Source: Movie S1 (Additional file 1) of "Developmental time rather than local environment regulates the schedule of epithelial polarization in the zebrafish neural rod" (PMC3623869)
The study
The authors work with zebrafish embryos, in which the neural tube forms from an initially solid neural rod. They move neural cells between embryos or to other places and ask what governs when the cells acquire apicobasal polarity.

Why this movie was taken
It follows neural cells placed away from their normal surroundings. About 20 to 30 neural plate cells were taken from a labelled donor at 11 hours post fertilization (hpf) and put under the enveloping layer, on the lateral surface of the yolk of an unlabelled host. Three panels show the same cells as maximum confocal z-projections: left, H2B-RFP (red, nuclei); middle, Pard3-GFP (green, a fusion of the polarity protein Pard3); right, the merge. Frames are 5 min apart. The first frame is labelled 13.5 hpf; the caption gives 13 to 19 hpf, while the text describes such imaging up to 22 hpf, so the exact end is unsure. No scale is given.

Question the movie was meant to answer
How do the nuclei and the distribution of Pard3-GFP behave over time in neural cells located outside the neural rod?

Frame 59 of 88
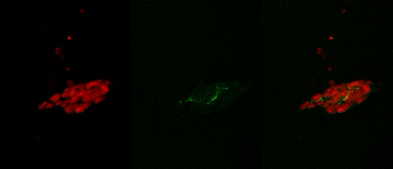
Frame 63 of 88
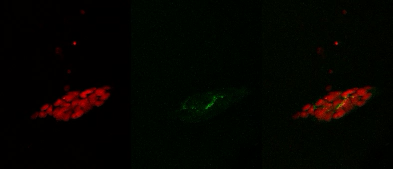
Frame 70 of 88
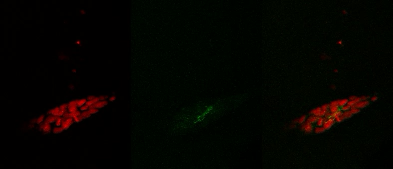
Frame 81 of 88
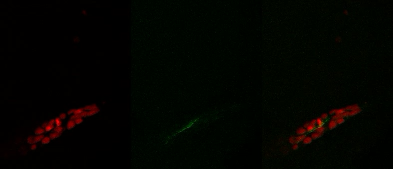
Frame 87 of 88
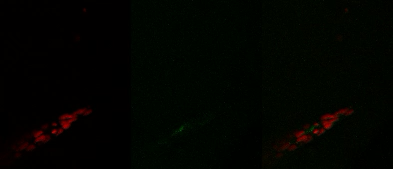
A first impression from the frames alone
A division places probable sisters on opposite sides of an existing ectopic Pard3 line. Seen: a bright chromatin bar on the line at frame 72 is followed by two bodies on opposite sides by frame 74, while a Pard3 line had been visible since about frame 50 and re-formed by 59. Known: midline crossing divisions in the rod deliver mirror-image daughters. Inference: the crossing-division behaviour can occur outside the rod, and here it follows the interface, so the interface may orient or position the division rather than result from it. Earlier crossing divisions could have been hidden in the crowded projection.

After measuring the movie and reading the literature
One late division straddles an ectopic Pard3 line
In one clump of fish neural cells grafted onto the yolk, one cell divided on a line of polarity protein that was already there and its two daughters lay on opposite sides of it in the flattened image, but the division was oblique and a single event cannot show that the line steered it.

Limits first. The claim needs depth information, a membrane label, a division block in yolk grafts and a second cluster. None is available. The one orientation test I could run went against the interface steering the division.

What is seen. Late in the movie the grafted cluster thins, in projection, to two rows of nuclei with a Pard3-GFP line between them. At frame 72 a metaphase plate sits on that line, about 0.5 px away. At frame 73, which the first reader did not have, it has become two parallel anaphase bars 6 px apart. Their distances from the line are -2.8/+1.3 px at frame 73 and -2.7/+2.8 at frame 74. The first is near measurement error on one side; frame 74 is the first firm straddle. After that the upper body overlaps another nucleus, so fate is not secure. The line is older: a streak by frames 48-50, a bar by about 58-64, still straightening until about frame 76.

Count. Of four late mitoses picked by eye, one straddles clearly, one probably at the line's end, one does not, and one pair is unresolved.

What it means. The axis is about 39 degrees to the line in projection, oblique rather than near-perpendicular. In a simple model, 89% of random in-plane axes would straddle from such a start, so the outcome does not show steering. A same-side pair at frames 77-78 also speaks against strong orientation. Against my own ordinary reading, one clear plus one probable straddle in three resolved pairs is more than a purely parallel phase predicts. The order line-then-division holds for this event only; earlier frames are too crowded to exclude divisions that helped build the line.

Other movies. Crossing divisions in the rod are plain in Movies S2 and S4. No other movie shows a yolk cluster.

In print. Fig 1C uses this experiment for Pard3 timing, without nuclei, and I found no division in the yolk cluster described. The paper reports that division mode follows cell age and that blocking division removes independent lumens of grafts within the neural tube. Earlier work describes ectopic crossing divisions that create apical planes; in the rod, Pard3 is apical after crossing divisions end, and sisters become offset.

Verdict. A real division, newly scored, of a known kind: late, oblique, probably across an existing ectopic line. Cause and mechanism are untested. The nominal time, 19.4 hpf, conflicts with a caption ending at 19 hpf, and Methods give 5 to 7 minute intervals.

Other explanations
1. True crossing division (C-division) run outside the rod by the cells' own timer, about 25%. For: straddling sisters; the source shows division mode follows cell age. Against: about 39 deg to the line; nominal time 13.5 h + 71 x 5 min = 19.4 hpf, after the reported switch to parallel divisions; no distinct Pard3 furrow focus, though one on a bright line could be hidden.
2. The existing interface orients the division, about 7%. For: temporal order only. Against: oblique axis; same-side pair at f77-78; random axes give the same outcome. Positioning of mitosis at the line is compatible with the data but n = 1 and ordinary.
3. Sisters not on opposite sides in 3D, about 10%, overlapping the others. For: maximum projection, crowding, overlap of the upper body from f74. Against: two clear rows with the line between them at f75-78.
4. The bodies are not sisters, under 5%. Against: parallel bars replace the plate in one frame.

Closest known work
Nearest: PMC3623869 (source, opened): same clusters, age-set division modes, division-dependent ectopic lumens in the neural tube. Left as new: one scored division at the Pard3 line of a yolk cluster.
PMC2791883 (opened, passages; review of Tawk 2007): ectopic C-divisions create ectopic apical planes and lumens. Same: mirror-image sisters across an ectopic plane. Differs: there division makes the plane, within neural primordium; here the plane is older.
PMC5994761 (opened, passages): Pard3 is apical after the rod has switched from crossing to parallel divisions. Same: apical Pard3 need not come from crossing divisions. Differs: in the rod.
PMC7774892 (opened, passages): C-division sisters become offset along the midline, as the two bodies are here. Differs: in the rod, membrane label.
PMC3545300 (Buckley 2013): tried, not available; known only as cited by the source.
PMC9753465: abstract only.

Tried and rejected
Pard3 furrow focus or line break at the division: none seen. Earlier crossing divisions in f36-67: too crowded to score, so whether earlier divisions built the line is open; this is not evidence that they did not. Straddling as proof of orientation: rejected. f66-67 as a full repeat: rejected, as it lies at the line's end where the local line is uncertain. f81-82 as a parallel division: withdrawn, pair unresolved. Saturation, splicing, misregistration: none explains the event.

